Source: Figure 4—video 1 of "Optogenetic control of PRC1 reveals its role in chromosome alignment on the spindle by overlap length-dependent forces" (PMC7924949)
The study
The authors built a light-controlled tool to change where PRC1, a crosslinker of antiparallel microtubules, sits in dividing human cells, and use it to test what PRC1 and the microtubule bundles linking sister kinetochore fibres (bridging fibres) do in metaphase. PRC1 is fused to tgRFPt and SspB (opto-PRC1); its light-sensitive partner iLID-CAAX is anchored at the cell membrane. The tool is designed so that the two bind under blue light and separate in the dark.

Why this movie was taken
It follows microtubules while the tool is switched on and off. One live human U2OS cell in metaphase at the start, endogenous PRC1 depleted by siRNA, transiently expressing opto-PRC1 (magenta) and iLID-CAAX; microtubules stained with the far-red dye SiR-tubulin (green). The cell also expresses CENP-A-GFP (not shown). Top: SiR-tubulin alone; bottom: merge. Light/Dark at upper right marks blue light on or off; the protocol is 20 min on, then about 10 min off. Clock in minutes, 0 to 30; stacks nominally 1 min apart. Scale bar 2 µm.

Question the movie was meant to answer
What happens to the opto-PRC1 and microtubule signals, and where in the spindle, during blue light and after it is turned off?

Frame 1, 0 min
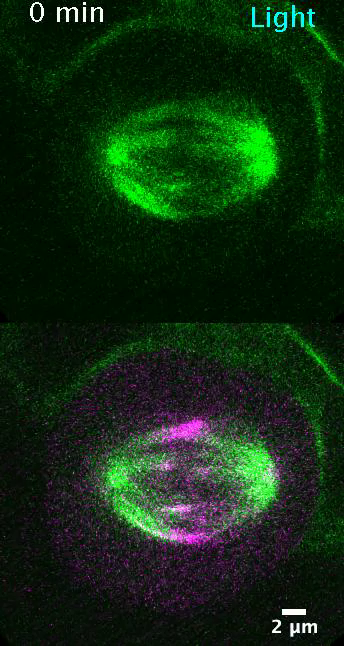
This U2OS cell holds a bipolar metaphase spindle. Kinetochore fibres run from each pole toward the chromosomes, and bridging fibres, which are bundles of antiparallel microtubules, span the middle and link sister kinetochore fibres. PRC1 crosslinks the antiparallel overlaps in these bridges; laser-cutting work suggests the bridges bear load between sister fibres under tension and shape the spindle's curved outline (PMC4728446). With endogenous PRC1 depleted, opto-PRC1 is probably the main PRC1 pool here. Blue light should let its SspB tag bind iLID at the membrane, so freely exchanging molecules are captured there and the overlaps gradually lose crosslinker; darkness should release them. The test is whether PRC1 leaves, whether microtubules go with it, and whether both return.

At the start, opto-PRC1 still occupies the overlaps. It forms short streaks along the spindle's midzone, strongest on the two outermost bundles and weaker on inner ones, as expected for a protein that prefers antiparallel microtubules. A fainter pool lies along both half-spindles, roughly a third of the midzone level near the poles. SiR-tubulin is densest at the poles and along the fibres beside them, where microtubules converge. The cytoplasm holds a faint diffuse opto-PRC1 pool, and the membrane shows no clear enrichment, so although the light is on, recruitment is not yet evident. Chromosomes and kinetochores are not displayed.

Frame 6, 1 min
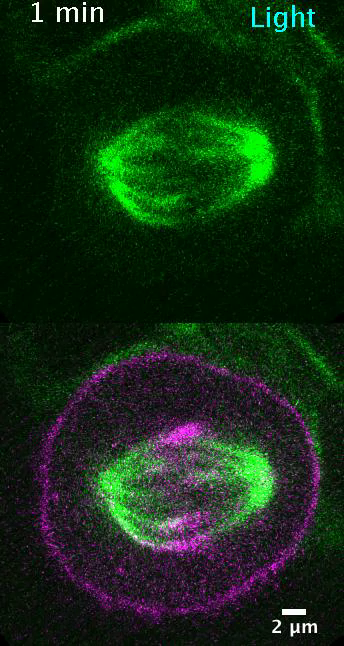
The membrane has begun capturing opto-PRC1: within a minute of blue light, it forms a nearly continuous rim around the whole cell where none was evident before. Such speed and even coverage fit iLID-CAAX sites that are available all around the cortex and bind SspB as soon as light exposes its docking site. The first molecules caught may be freely diffusing ones, since diffusion crosses a cell this size in seconds to tens of seconds. The cytoplasm does not dim measurably, however, perhaps because it is resupplied from the spindle or because blurred membrane signal from above and below adds to it.

The spindle already loses some opto-PRC1, mainly outside the overlaps. The faint pool along the half-spindles falls by roughly a third to a half, whereas the midzone peak falls only by about a tenth. Molecules scattered along the half-spindle fibres are probably bound weakly and exchange fast, while overlaps hold theirs longer. The midzone streaks look a little weaker and less crisp, which could be early loss, but the spindle has also shifted slightly, so a focus change could contribute. SiR-tubulin still shows a bipolar spindle with dense poles and curved fibres, with no clear microtubule loss attributable to PRC1 removal yet.

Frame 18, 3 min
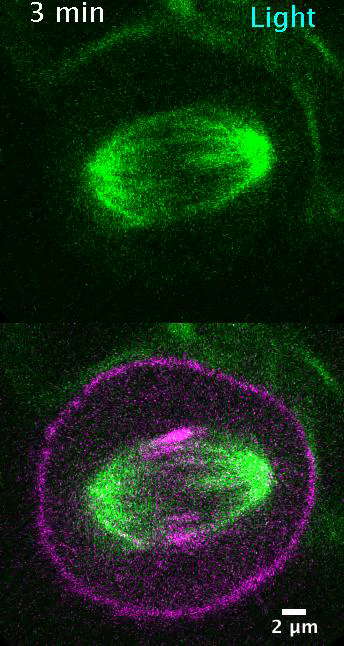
The membrane keeps accumulating opto-PRC1, while the midzone overlaps still hold much of theirs. The rim is continuous and somewhat sharper than at 1 min, so the iLID sites are still filling or retaining what they caught. The bound pool is draining slowly at most: the more diffuse opto-PRC1 signal inside the spindle has thinned, but the outermost bundle on one flank carries a compact, bright streak, and two short streaks remain on the opposite flank. That outer streak looked smaller at 2 min and is strong again now, so the weakening I called possible early loss was probably at least partly focus. Overlaps with many PRC1 sites may also hold it longer, because released molecules can rebind before reaching the membrane.

The spindle has rotated slightly but stays bipolar, with dense poles. SiR-tubulin looks fainter along part of the midzone flank, yet with this rotation, bridging-microtubule loss cannot be concluded.

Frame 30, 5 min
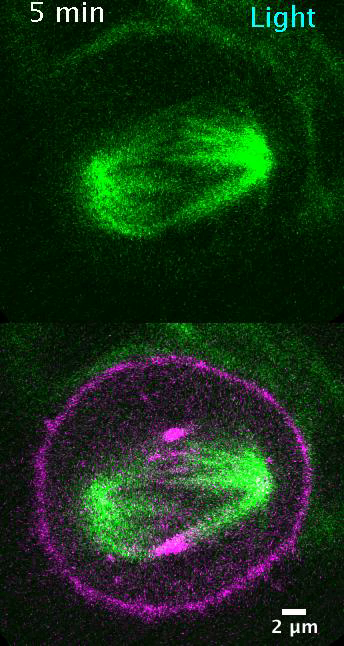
Opto-PRC1 is held in compact overlaps, but the two flanks of the spindle behave oppositely. On the flank that was brightest at 3 min, the outer streak shortens steadily from about 3 to 2 µm and becomes a small, dense spot, with faint, thin streaks on inner bundles beside it. On the opposite flank, the outer overlap brightens into one solid streak. Blue light should not add PRC1 to an overlap, so that gain probably reflects the spindle rolling and bringing this bundle into focus, although redistribution or merging of neighbouring bundles is possible. SiR-tubulin supports a roll: the brightening flank now shows a crisp fibre from one pole, while the other flank has faded around the opto-PRC1 spot.

That fading could also include real microtubule loss, but one-sided change cannot establish it. The spindle's total opto-PRC1 hardly changes over these two minutes and the membrane rim gains only slightly, so rapid capture seems largely over. What remains resists removal. In metaphase RPE1 cells only about half of the spindle's PRC1 exchanges quickly, in about 6 s (PMC8500333), so the retained pool here may be the tightly bound part or molecules that rebind before reaching the membrane.

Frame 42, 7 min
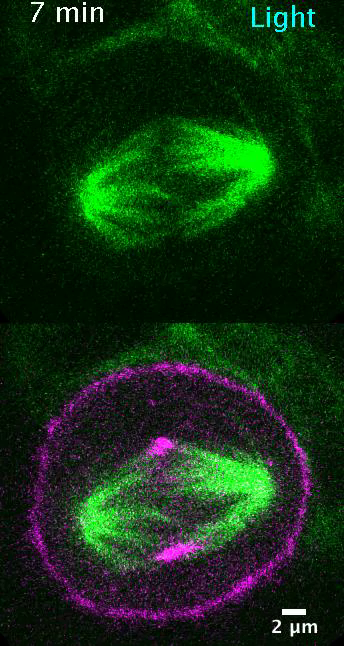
The inner overlaps are losing their visible opto-PRC1, while the outermost bundle on each flank keeps a dense cluster. The thin inner streaks were still present at 6 min and have almost disappeared at 7 min. Continued unbinding followed by capture at the membrane would do this, and weakly loaded overlaps should drop out of sight first. However, the spindle also shifted in that last minute, so some streaks may have left the focal plane. One outer cluster stays compact, and the other remains elongated but looks slightly thinner. The membrane rim does not clearly gain signal, as expected if the remaining release is slow.

Microtubules have not followed PRC1 out in any obvious way. SiR-tubulin again outlines curved fibres from both poles toward the flank that had faded at 5 min, so that fading was probably mostly spindle roll rather than microtubule loss. The equator remains dimmer than the poles, but this image cannot separate fewer bridging microtubules from normal spindle geometry. The poles are moving apart in the image, from about 12.9 to 13.5 µm, either because the spindle lengthens or because its axis settles into the focal plane.

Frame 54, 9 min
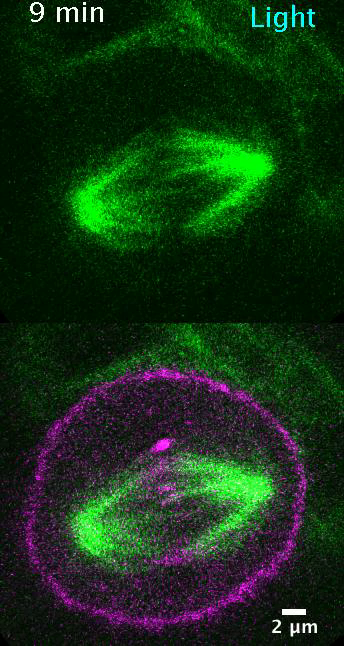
The outer overlap that looked most persistent is now losing opto-PRC1. Its solid streak is weaker and more diffuse at 8 min, and only a faint haze remains at 9 min. Opto-PRC1 on the whole spindle falls by about two fifths in these two minutes, after holding steady since 3 min. Continued unbinding and capture at the membrane fit this loss, but the spindle has tilted again, so part of the bundle may have left focus. The rim does not clearly brighten, though a small released pool spread over the whole cortex would be hard to see.

On the opposite flank, opto-PRC1 shrinks to a small, dense spot. SiR-tubulin has drawn inward from it, leaving the spot just outside the visible spindle, so it may be an aggregate or a bundle with too few microtubules to detect. Faint inner streaks have also reappeared, which means their loss at 7 min was partly focus.

The spindle remains bipolar with strong polar fibres. Its poles now lie about 14 µm apart, some 2 µm more than at the start; this could be real lengthening as the crosslinker leaves, or an axis that was tilted out of the plane earlier. SiR-tubulin is weak across the equator beside the fading overlap, which could mean fewer bridging microtubules, but the tilt prevents that conclusion.

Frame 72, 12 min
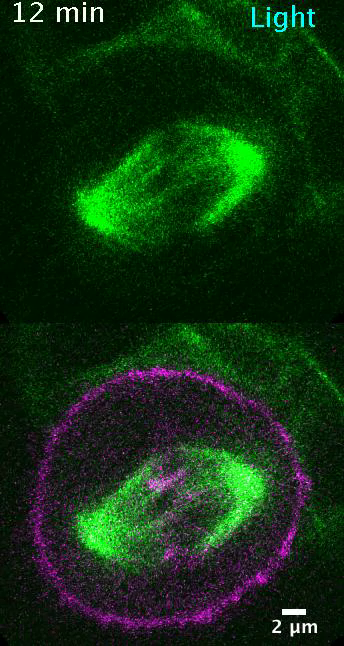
Opto-PRC1 is now mostly confined to a few weak midzone overlaps. The dense spot outside the spindle resolves into two neighbouring clusters at 10 min, becomes a dim, diffuse patch at 11 min and is gone at 12 min. Having persisted for minutes, it fades too abruptly for steady unbinding alone, and it blurs as it dims, so it probably rolled out of focus, although dispersal is possible. Over the same interval, inner overlaps brighten into a clear cluster by 11 min, which at 12 min is about as bright but drawn out along the spindle axis, with short, fainter streaks beside it. That also fits rolling, and shows that inner bundles still retain some crosslinker after 12 min of light. The opposite outer overlap keeps only a small remnant. The membrane rim dims slightly, about in step with the whole cell's label, so this looks more like fading or focus than release.

SiR-tubulin still shows two focused poles. One flank looks interrupted near the equator at 11 min but is more nearly continuous at 12 min, so that gap was not lasting microtubule loss; the opposite flank stays open. The spindle is shorter in the image, with poles about 13 µm apart instead of 14 µm, and rounder, which could be a real shape change or tilt.

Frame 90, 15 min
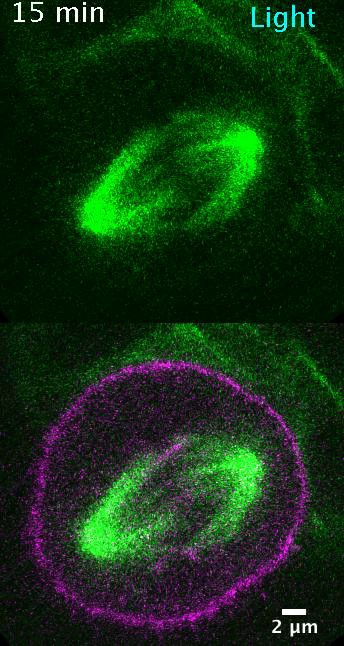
Opto-PRC1 continues to drain from the midzone overlaps, and little of it now remains visible. The inner cluster seen at 12 min gives way by 13 min to a thin streak nearer one flank, which is short at 14 min. By 15 min, a faint, slender streak lies along that flank's outer fibre, while inner bundles hold almost nothing and the opposite flank keeps only a weak remnant. These streaks change position and length between stacks as the spindle turns, so they may be different bundles passing through focus. Still, no orientation now reveals an overlap as strong as the early ones, which makes real net loss more convincing than any single disappearance did. The membrane stays occupied without clear further gain.

Microtubules outlast their crosslinker: SiR-tubulin still shows two focused poles and curved fibres on both flanks, including beneath the last streak. The equator remains dim, so partial bridge thinning is possible. Pole separation is roughly unchanged since 12 min, giving no sign of progressive shortening.

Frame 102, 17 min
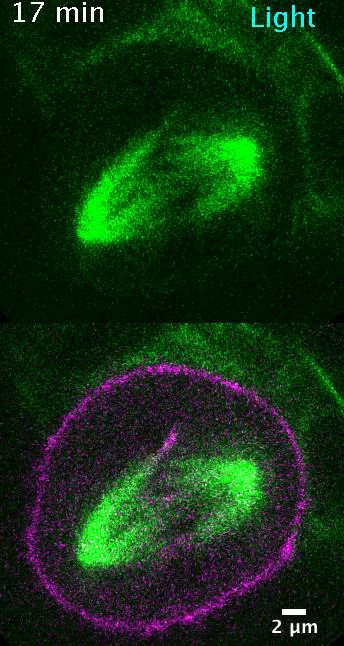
One outer bundle is splaying away from the spindle body, and it carries most of the opto-PRC1 still visible on microtubules. Its slender streak becomes shorter and denser by 16 min, then swings outward by 17 min, projecting toward the cortex. SiR-tubulin shows a thin fibre running from one pole to the streak's base, but no clear continuation from the streak to the other pole. The far half may have detached, so that the bundle no longer holds a smooth arc between the poles, or it may simply curve out of focus as the spindle turns. A weakened bridge could allow such splaying, but one bundle cannot show that PRC1 loss caused it.

The streak's brightening probably reflects focus or compaction, since the light is still on and should not load PRC1. Elsewhere the overlaps keep only faint haze, so net depletion still holds, although this bundle retains more than the 15 min view suggested. The membrane stays occupied, and pole separation is essentially unchanged.

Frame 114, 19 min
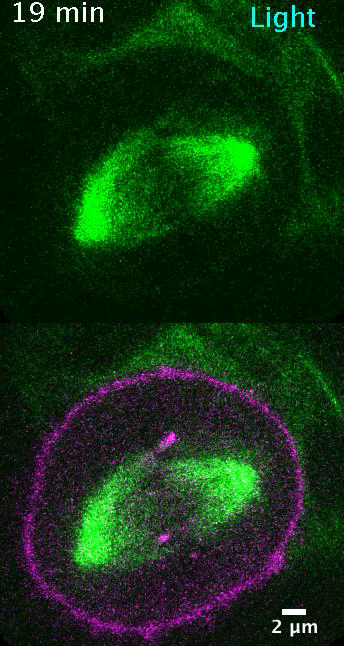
The splayed outer bundle still holds most of the visible opto-PRC1 late in the light period, but it has stopped moving outward. Its streak is denser at 18 min, when SiR-tubulin shows a thin, straight fibre reaching it from one pole, then shortens to a compact cluster at 19 min as that fibre fades. The overlap may be compacting, though a tilt that foreshortens the bundle would look similar. No fibre from the other pole clearly meets the cluster, so detachment remains possible but unproven.

On the opposite flank, a small opto-PRC1 spot appears at 19 min where only haze was visible before. Under light, this is more likely a retained cluster turning into focus than fresh loading. Removal is therefore substantial but incomplete.

SiR-tubulin is weaker through the spindle's middle at 19 min, while both poles stay dense and about equally far apart. Bridge thinning would fit, but the tilt again confounds it. The membrane still holds its opto-PRC1.

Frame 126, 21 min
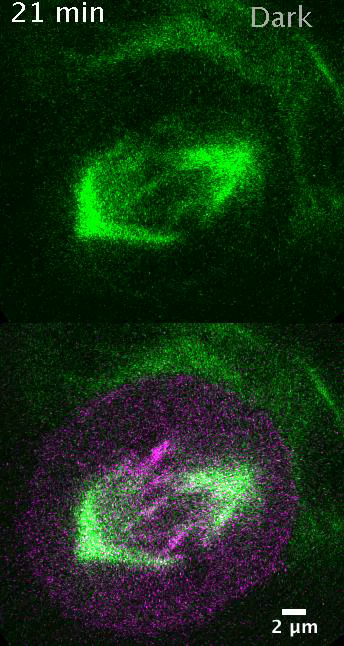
Turning off blue light releases opto-PRC1 from the membrane, and the whole spindle reloads it almost at once. The rim is still strong at 20 min, under light, but nearly gone at 21 min, while the diffuse cytoplasmic pool brightens. This speed fits iLID relaxing in the dark, where the bond has a half-life under 30 s (PMC6037482).

The first uptake is spread along the spindle rather than confined to overlaps. Opto-PRC1 rises on the polar fibres nearly as much as in the midzone, and its total on the spindle is already back near the 0 min level. Freed molecules probably bind wherever microtubules offer sites, including weak ones outside antiparallel overlaps. Overlaps gain too: the two outer clusters lengthen and inner streaks appear between them. Such a concerted gain is hard to explain by roll alone. Uptake is much faster than the earlier loss, probably because released molecules only need to diffuse to open sites, whereas removal had to work against tight binding or rebinding.

SiR-tubulin shows a thin inner fibre beside one returning streak, and a sharp outer fibre from one pole. The outer fibre was already emerging at 20 min, before release, so focus probably contributes and microtubule recovery is unproven.

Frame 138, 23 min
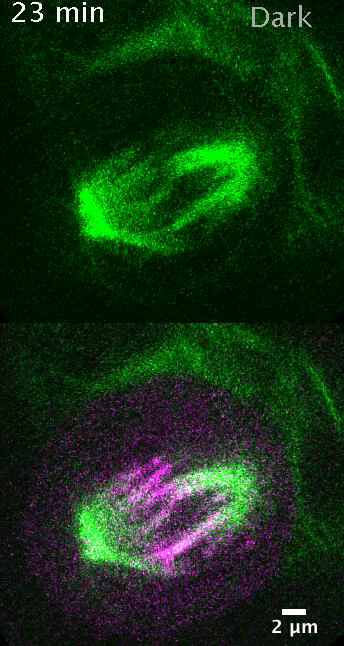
The spindle keeps reloading opto-PRC1 and begins to concentrate it in the midzone, across many bundles. By 22 min one flank carries several parallel streaks where a single outer cluster dominated at 21 min, and an inner streak persists between the flanks. On the opposite flank, a short cluster grows into a long, strong streak by 23 min. The midzone nearly doubles its signal in these two minutes while the pole-most regions hardly gain, so opto-PRC1 now favours the middle again. The total on the spindle exceeds what was visible at 0 min by about a third. The membrane rim is gone and the cytoplasm dims, so freed molecules are probably being drawn onto microtubules. So many overlaps filling together shows that binding sites are available after the light period.

The long streak spans about 6 to 7 µm and reaches well toward one pole. PRC1 zones on outer fibres of HeLa spindles average 4.5 µm (PMC4728446). The antiparallel overlap may have lengthened, or opto-PRC1 may also be binding weakly along the neighbouring fibre.

SiR-tubulin now follows this streak from that pole to the equator, where the fibre stopped short at 21 min. Returning crosslinker could be rebuilding the bundle, but the other pole's outer fibre fades meanwhile, so roll may contribute. Pole separation falls slightly, from about 13.1 to 12.5 µm.

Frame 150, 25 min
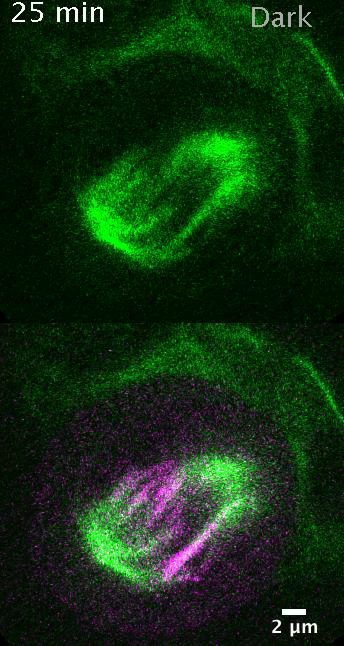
Reloading of opto-PRC1 is levelling off, with the crosslinker held in many midzone overlaps at once. The spindle's share of the cell's opto-PRC1 signal in this plane stays near one half; its absolute brightness declines, but so does the whole cell's, as bleaching would cause. The long outer streak stays strong and straight, and several parallel streaks persist on the opposite flank, though they soften by 25 min, probably as those bundles leave focus. The membrane shows no rim and the cytoplasm stays dim, so most of the releasable pool has probably been taken up, and further gain would be slow.

SiR-tubulin now gives a nearly closed outline on the streak's flank. The fibre from the far pole, faded at 23 min, thickens and curves round to meet the end of the streak by 25 min. This weakens the idea that the bundle had lost its far half, and favours roll for much of the earlier gap, although crosslinker-assisted rebuilding remains possible.

The poles look broader and are closer together, about 11.6 µm apart against 12.5 µm at 23 min, making the spindle rounder. Tilt could do this as readily as true shortening.

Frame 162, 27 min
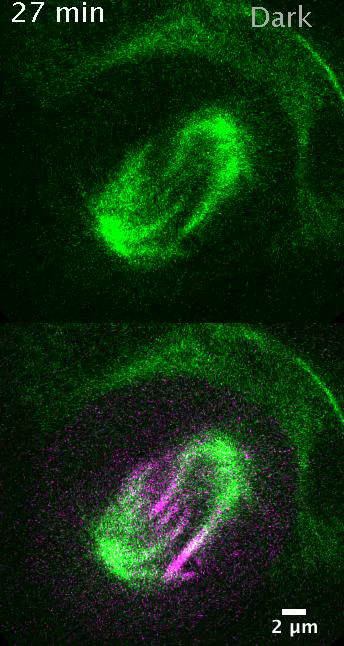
The reloaded spindle holds its opto-PRC1, but the overlaps that carry it look shorter. The long outer streak keeps its peak strength while contracting from about 6 to 5 µm. The spindle's share of the cell's signal stays near one half, so the plateau continues as a ratio while the label as a whole fades. Opto-PRC1 may be leaving weak sites at the streak's end and staying in a tighter overlap, though turning could shorten the visible part. On the opposite flank, the streaks blur at 26 min, and by 27 min several short, parallel streaks lie on inner bundles across the midzone. Such a shift fits continued turning, which brings different overlaps into focus, better than transfer between bundles. The rim has not returned, and the cytoplasm stays dim.

SiR-tubulin now shows thin inner fibres running toward these overlaps, so some interior bundles retain or have regained microtubules; focus prevents telling which. The long streak's densest end extends past the clearly visible part of its fibre, and the far pole's fibre beside it has thinned again, so the nearly closed outline at 25 min was not stable.

The spindle looks narrower, with poles slightly farther apart, so the earlier rounding was not progressive shortening and was probably largely tilt. Nothing suggests anaphase, although chromosomes are not shown.

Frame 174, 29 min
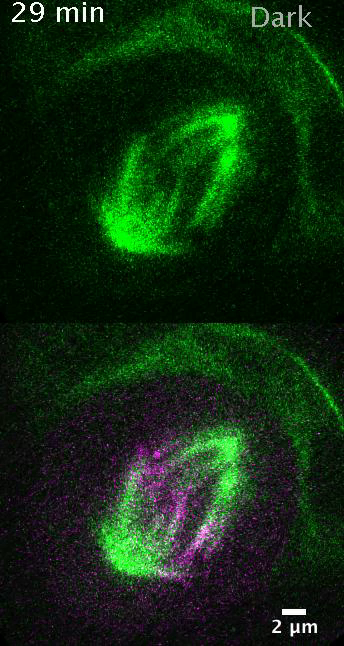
The spindle is probably turning again, so different opto-PRC1 overlaps come into view while the reloaded state persists. The long outer streak is still strong at 28 min, and by 29 min it is dimmer and has shortened to under 4 µm, from about 5 µm at 27 min. Inside the spindle, several short streaks give way to one thick streak at 28 min, then to a thin, weak one closer to the fading streak. Meanwhile small clusters appear at the equator of the opposite flank. In the dark no rim re-forms to capture the protein, so the dimming suits loss of focus and overall fading better than renewed capture, while some real compaction of the overlap is possible. About half of the cell's opto-PRC1 signal in this plane still lies on the spindle, so single-streak changes do not mean it is unloading.

SiR-tubulin sharpens into distinct fibres from both poles. On the flank with the new clusters, these fibres stop short of each other and opto-PRC1 lies near the gap, where a bridge would be expected. Complete microtubule recovery there is not shown. Pole separation changes little, and no anaphase elongation is evident.

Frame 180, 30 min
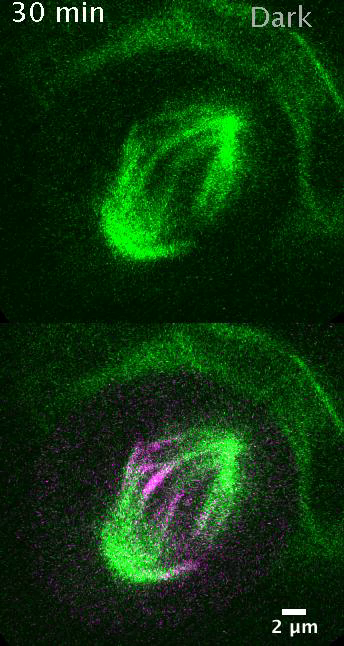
The spindle ends the dark period with opto-PRC1 back on overlaps across the midzone, and a continuing turn now shows more of them. On the flank that held small clusters at 29 min, one thick, dense streak and several thinner ones appear, while an inner streak persists. The opposite flank's streak fades further, but a neighbouring outer bundle carries opto-PRC1 toward its far end. Gain and loss on opposite flanks within a minute suit roll better than new loading, and no membrane rim returns.

SiR-tubulin now traces a curved fibre from one pole through the thick streak toward the other, so the gap at 29 min was probably mostly focus rather than a missing bridge. The other flank still looks open near the equator.

Overall, opto-PRC1 left slowly and incompletely under light and returned within minutes in darkness. The spindle stayed bipolar, with poles between about 11.6 and 14 µm apart in the image. It looked longer under light and shorter after darkness, but tilt could account for that. Partial bridge thinning and recovery remain possible but unproven in this turning cell.

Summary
PRC1 crosslinks antiparallel microtubules in the bridging fibres between sister kinetochore fibres. Exchange between these overlaps and the cytoplasm lets a membrane trap drain them. At 0 min opto-PRC1 marked the midzone, with a fainter pool along the half-spindles. By 1 min of blue light it lined the whole membrane, and the half-spindle pool fell before the overlaps did. Opto-PRC1 on the spindle dropped by about 40% by 3 min, held until 7 min, was down about 65% at 9 min and about 80% at 20 min; one splayed outer bundle held most of the visible remainder at 17–19 min. In the dark, the rim was nearly gone at 21 min. Opto-PRC1 first returned almost evenly along the whole spindle, reaching its 0 min total by 21 min, then concentrated in many midzone bundles and peaked about a third above that at 22–23 min. From 23 min about half of the cell's signal in this plane stayed on the spindle while the whole label faded. The spindle stayed bipolar and showed no anaphase elongation. Its turning changed which bundles were in focus, so single-streak changes are unreliable.

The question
For opto-PRC1, the movie gives a clear qualitative answer. Blue light moves it from the spindle to the membrane, slowly and incompletely (0, 9, 20 min); darkness clears the membrane and reloads the spindle within one to three minutes (20, 21, 23 min), still present at 30 min. Another cell of the study, under a similar light and dark protocol, drains and reloads in the same order.

For microtubules, the answer is partial. Polar and kinetochore-fibre regions remain strongly labelled throughout. SiR-tubulin in the midzone, relative to the adjoining half-spindles, falls from about 0.65 at the start to 0.5 at 19–20 min and returns to about 0.65–0.8 at 27–30 min. This fits partial bridge thinning and recovery, but the ratio also touched 0.5 briefly at 9 min, so spindle turning could produce much of it. One cell without a light-insensitive control cannot establish cause.

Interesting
1. Overlaps lose opto-PRC1 unevenly and slowly: dense outer clusters outlast inner streaks at 7 min. In metaphase RPE1 cells about half of PRC1 exchanges in about 6 s (PMC8500333), so the lasting pool here may be tightly bound or may rebind before capture. Confidence is low to moderate, because focus contributes. Test: track every bundle in full stacks and compare photobleaching recovery in inner and outer bundles.

2. Returning opto-PRC1 coats the whole spindle at 21 min, then forms long streaks. One spans about 6 µm at 23–25 min and under 4 µm at 29 min. The other cell's reloaded band also narrows along the spindle axis over several minutes. A sudden free supply may fill weak sites first and then sort into overlaps, or overlaps may have lengthened while crosslinker was low. I am confident of the broad first uptake, but unsure of the cause. Test: measure streak lengths in three dimensions before and after light, and map microtubule polarity with a plus-end marker.

3. The poles move apart in the image from about 12 to 14 µm by 9 min of light and lie 11.6 µm apart at 25 min in the dark, and one opto-PRC1-bearing bundle projects outward at 17 min. Weaker bridges might allow both, but tilt and focus could produce them. Confidence is low. Test: measure pole distance and splaying in three dimensions with CENP-A-GFP, and compare with cells lacking iLID.

